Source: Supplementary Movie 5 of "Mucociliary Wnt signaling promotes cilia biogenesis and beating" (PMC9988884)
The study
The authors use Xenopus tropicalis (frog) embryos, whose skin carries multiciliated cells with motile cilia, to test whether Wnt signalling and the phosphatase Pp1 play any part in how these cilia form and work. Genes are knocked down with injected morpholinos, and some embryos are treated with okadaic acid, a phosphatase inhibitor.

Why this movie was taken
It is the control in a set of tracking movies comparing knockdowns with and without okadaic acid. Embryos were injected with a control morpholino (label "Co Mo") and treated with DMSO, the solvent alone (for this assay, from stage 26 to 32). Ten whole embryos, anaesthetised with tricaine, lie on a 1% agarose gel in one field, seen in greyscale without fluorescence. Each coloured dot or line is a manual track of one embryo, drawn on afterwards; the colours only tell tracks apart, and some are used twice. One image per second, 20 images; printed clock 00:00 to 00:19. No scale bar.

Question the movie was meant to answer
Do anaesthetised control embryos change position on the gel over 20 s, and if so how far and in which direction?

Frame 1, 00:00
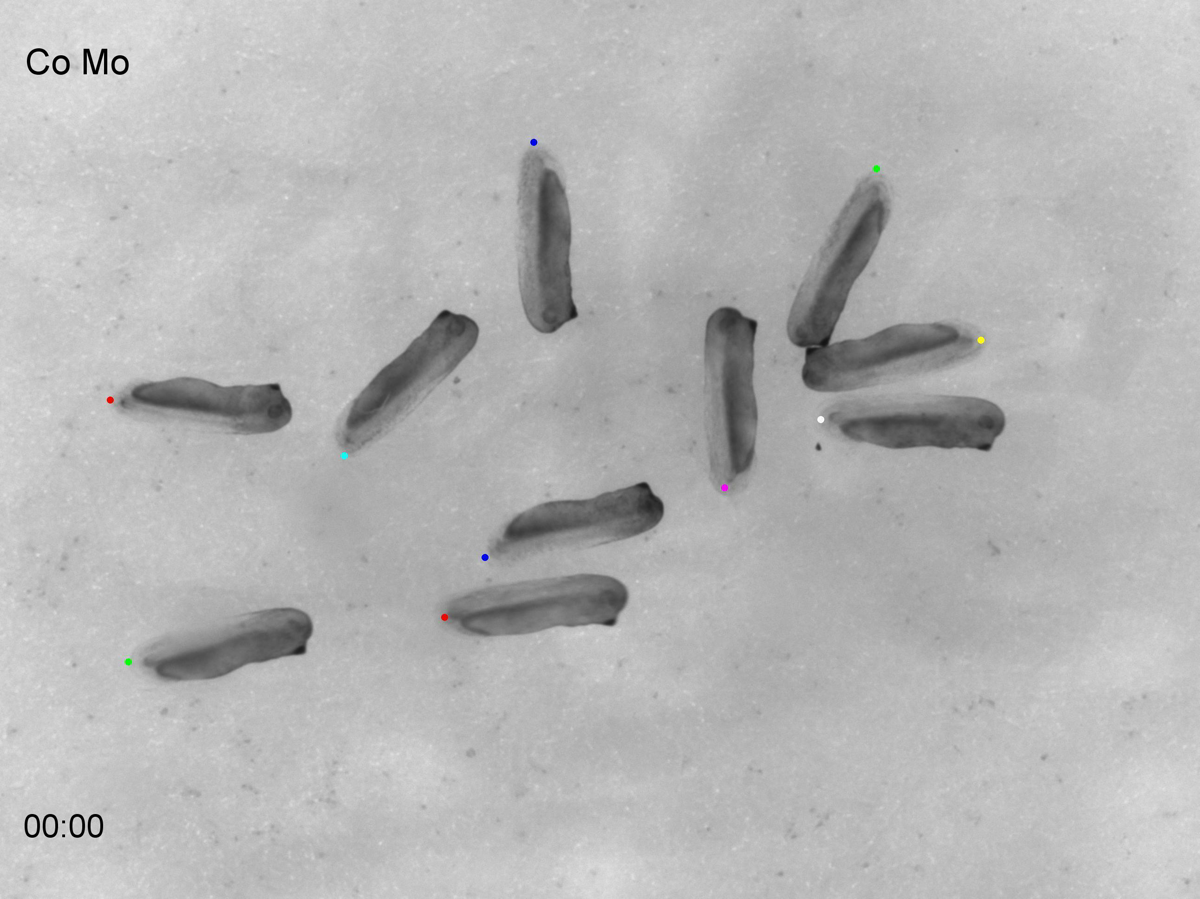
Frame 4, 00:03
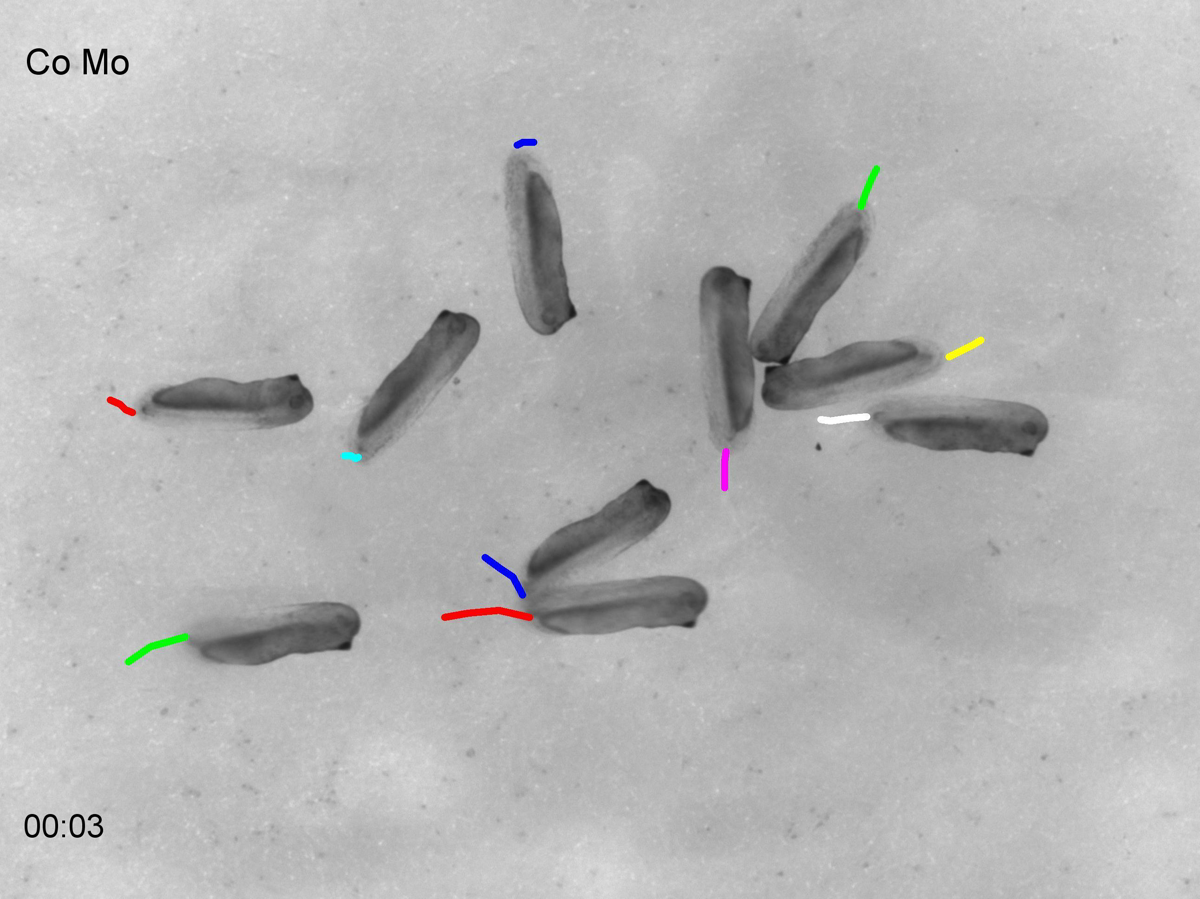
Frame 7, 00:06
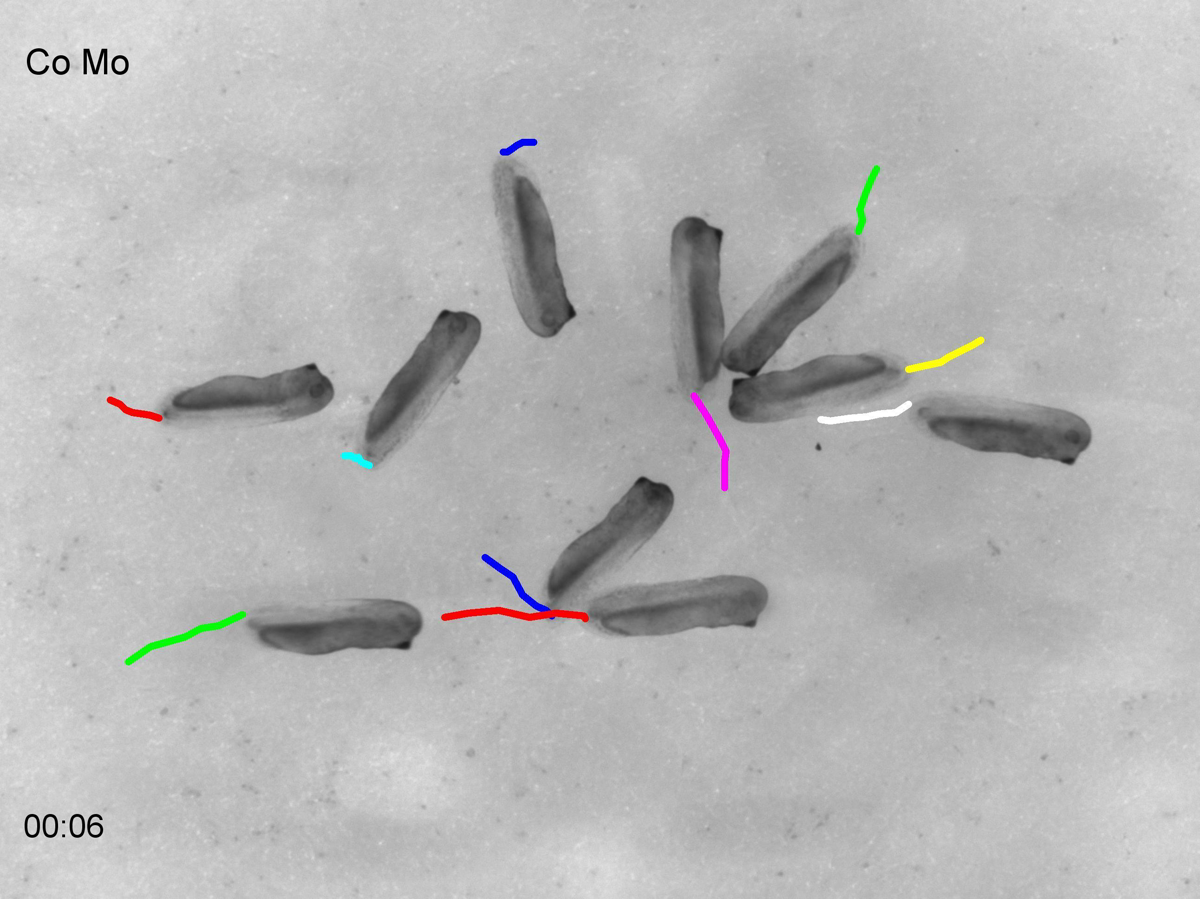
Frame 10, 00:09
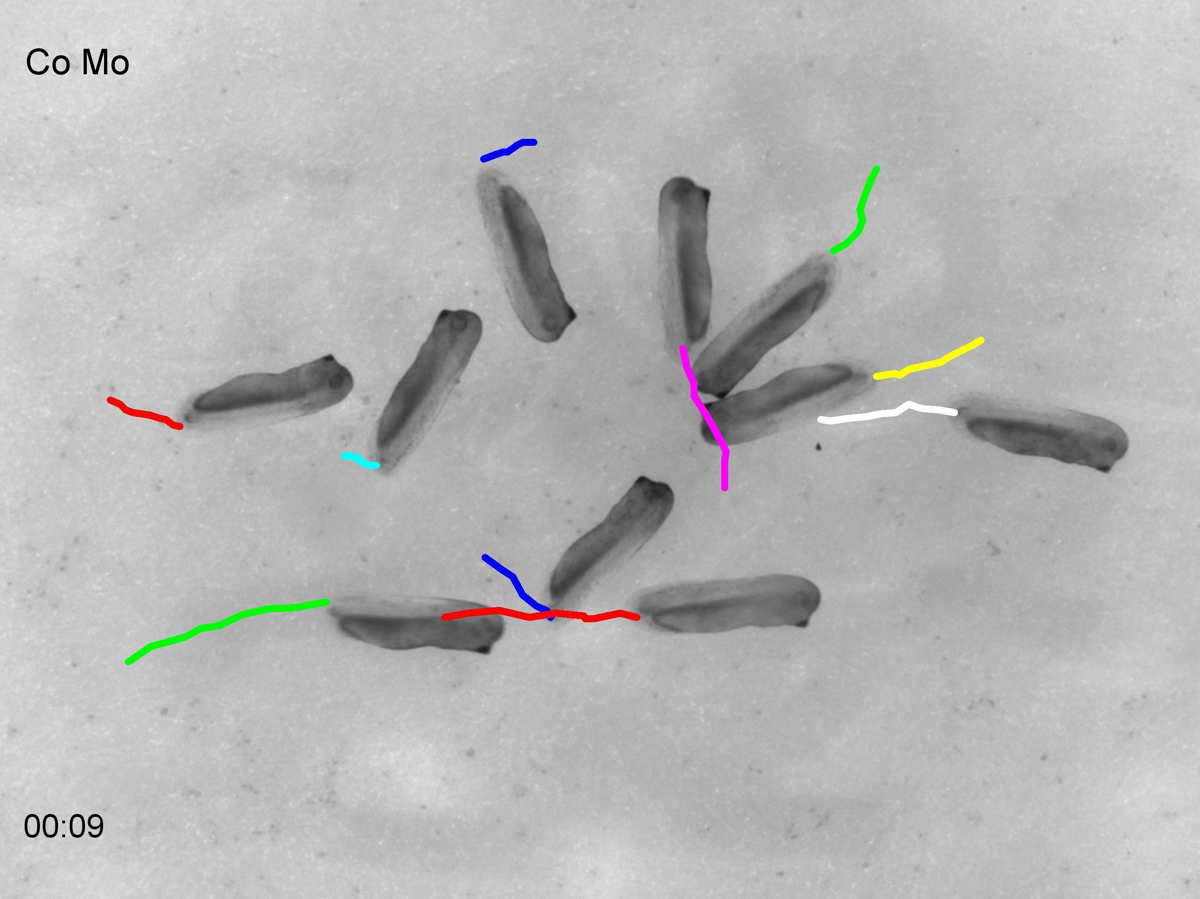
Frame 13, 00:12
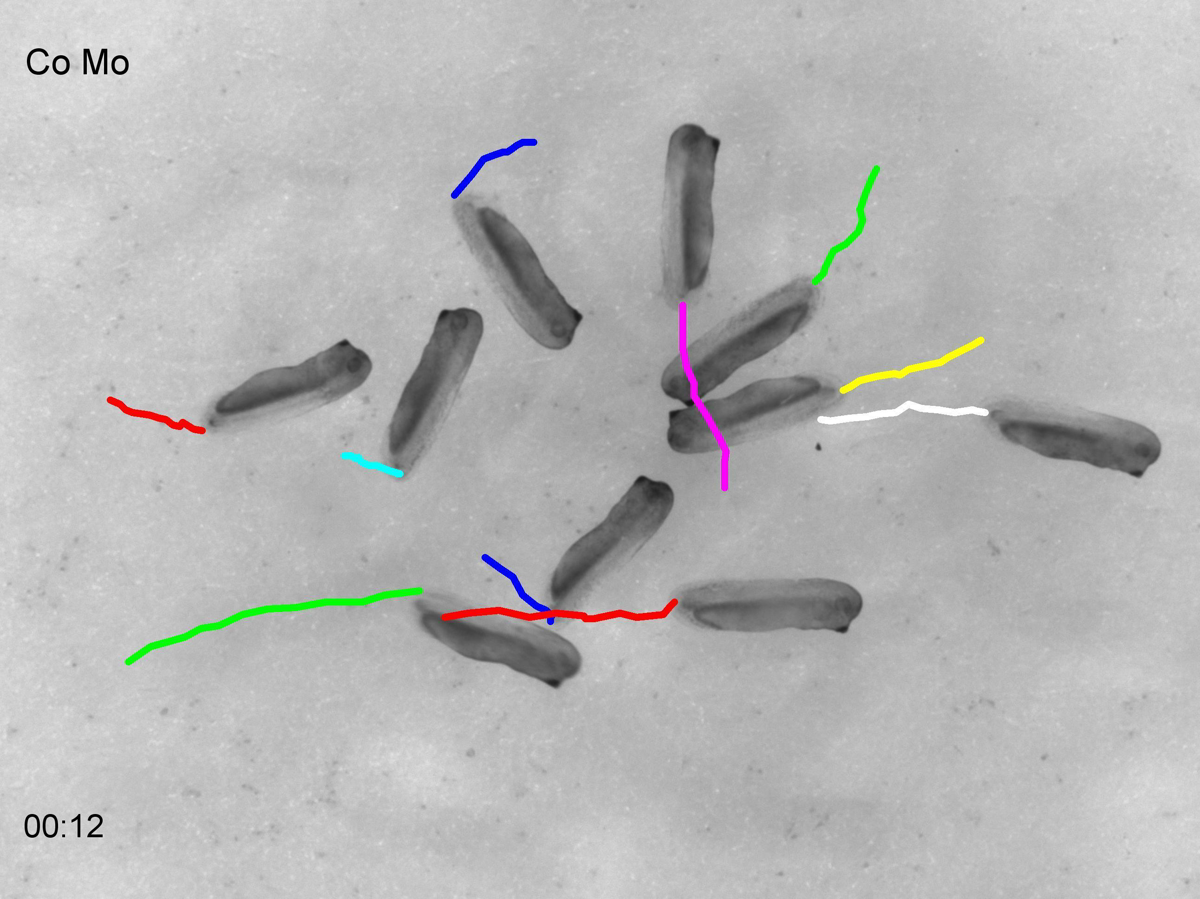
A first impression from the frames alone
Turning is biased to the ventral side and looks similar whether or not the embryo travels; the cement gland may act as an off-axis brake. Seen: nine of ten embryos make a net turn toward the cement-gland side. They turn left or right in the image depending on the flank they lie on, which argues against a common current. The three embryos with nearly fixed heads turn about 30 to 55 degrees. That overlaps the roughly 40 to 50 degrees turned by the far-left and lower-left gliders, so rotation seems partly separate from forward progress. Inference: if head-first ciliary thrust acts near the midline while sticky drag acts at the ventral, anterior cement gland, the embryo should curve ventrally when drag is weak and pivot ventrally when the gland is held. One geometry would then explain both gliders and pivoters. A dorsal-ventral difference in ciliary output is the main alternative. The former leader's late turn about a point toward the rear does not fit a gland anchor, so the gland cannot be the whole explanation.

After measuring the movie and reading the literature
Gliding frog embryos curve toward their belly side
In four movies without a gliding defect, 38 of 39 anaesthetised frog embryos that turned while gliding on their skin cilia turned toward the belly side; what causes this was not tested, and the sticky cement gland sits near the pivot in only some of them.

First, what is missing: no movie removes the gland, maps flow or bends an embryo, so the cause is untested. Bend also failed to predict turning in the movie in question.

Anaesthetised frog embryos on gel lie on one flank and glide head-first on their skin cilia. The first reader saw that they turn toward the side bearing the cement gland, the belly side, and proposed that the gland acts as an off-axis brake.

The turning is real. I tracked sixty embryos in six movies and read gland side from aligned crops. In this movie nine of ten turn ventrally by 7-56 degrees; the exception, -43, touches neighbours throughout. Contact-free steps run 67 ventral to 1 dorsal. Both screen directions occur and the background is fixed. The bias repeats in untreated controls (10:0), WNT3A (10:0) and WNT3A+DKK1 (9:0), making 38 of 39 with this movie. It is absent in ccny/l1 morphants that barely move (2:2) and not seen in those given okadaic acid (3:3).

The claim that turning is similar whether or not the embryo travels is local to this movie; in the five others they rise together (rho 0.85-0.93).

The gland fits part of the data. The three pivoters here rotate about a point beside it, as if it had stuck. But in the three younger movies none of nine slow turners pivots there, and in WNT3A the assumed gland point travels farther than the centroid in seven of ten embryos, less in three.

Shape is my leading alternative, at about 45%. Among 29 pooled movers, turn per body length rises with bend (rho 0.78), and three strongly oppositely bent okadaic-acid-treated morphants turned dorsally, one by 179 degrees. Against it, four weakly dorsally bent embryos in this movie turned ventrally, so only three of seven dorsally bent embryos followed their bend; the relation is significant within one of six movies; and stage, batch and bend are confounded. That 34 of 35 ventrally bent embryos turned ventrally cannot separate shape from any other ventral bias. A dorsal-ventral difference in ciliary output (about 30%) would explain the straight embryos better.

The paper measures speed. Its Figs 1, 2, 4 and Supplementary Fig. 1 draw curved tracks, mostly on the belly side, without comment that I found; other supplementary pages were not viewed. Circling of asymmetric self-propelled bodies is known in colloids; I found no report for frog embryos in eight searches.

Decisive test: isolated embryos on each flank, gland intact or removed, straight or bent, with surface flow mapped.

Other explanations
1) Cement gland as off-axis brake: about 15% as general cause; about 60% as the pivot of the three main-movie pivoters. For: pivot within about 0.1 L of the gland in 3 of 3 there, and about 0.14 L in 1 of 3 in ccny/l1+OA. Against: 0 of 9 slow turners in the three younger movies (gland position assumed the same fraction of length); in WNT3A the assumed gland point travelled farther than the centroid in 7 of 10 but less in 3 of 10, those 3 being compatible with anterior drag; gland-side embryos turned dorsally in 3 ccny/l1+OA cases. 2) Dorsal-ventral difference in ciliary output or contact: about 30%. It explains nearly straight embryos turning ventrally, which shape does not; untested, and the three dorsal turners count against it unless those morphants differ. 3) Common current or drift: <2%; fixed background, mixed screen directions. 4) Contact: may explain the one dorsal exception, not the bias (67:1 free steps). 5) Muscle activity: <3%; rigid outlines, smooth turning, woken embryos excluded in Methods. Percentages are judgement; causes can coexist.

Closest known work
Nearest: PMC9988884 (source, opened): same embryos, curved tracks drawn on the belly side, direction not stated in the passages read. PMC8479359 (opened): asymmetric L-shaped self-propelled particles rotate one way and circle because of shape; colloids and simulation. What is left as new is the count and body-frame measurement of the ventral bias and the pivot positions, not the principle that asymmetric self-propelled bodies circle. PMC11208920 and PMC11535434 (opened by word search only): no gliding-direction passages. PMC8233316, PMC6168554 (search result only, a check, not opened). Eight searches (20, 21, 26, 27, 29, 30, 31, 37) gave no paper on turning direction of gliding frog embryos; older, non-open work was not reachable.

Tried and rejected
Camera drift and repeated frames. Screen-direction bias (6:4). Contact as general cause (free steps 67:1). Tracking noise: two still embryos 0 deg, a third 0.39 deg SD per step. One gland pivot for all movies: 0 of 9 younger slow turners. Bend as sole cause: rejected in the main movie (rho 0.03); edge and erosion variants left the pooled correlation at 0.43-0.48 without rescuing it. Limits: bend comes from silhouettes including fin and belly; gland sides and positions by eye, and I was not blind to the hypothesis; in ccny/l1 Mo, embryos 8 and 9 were split imperfectly, and embryo 8 is among the 35 ventrally bent ones.

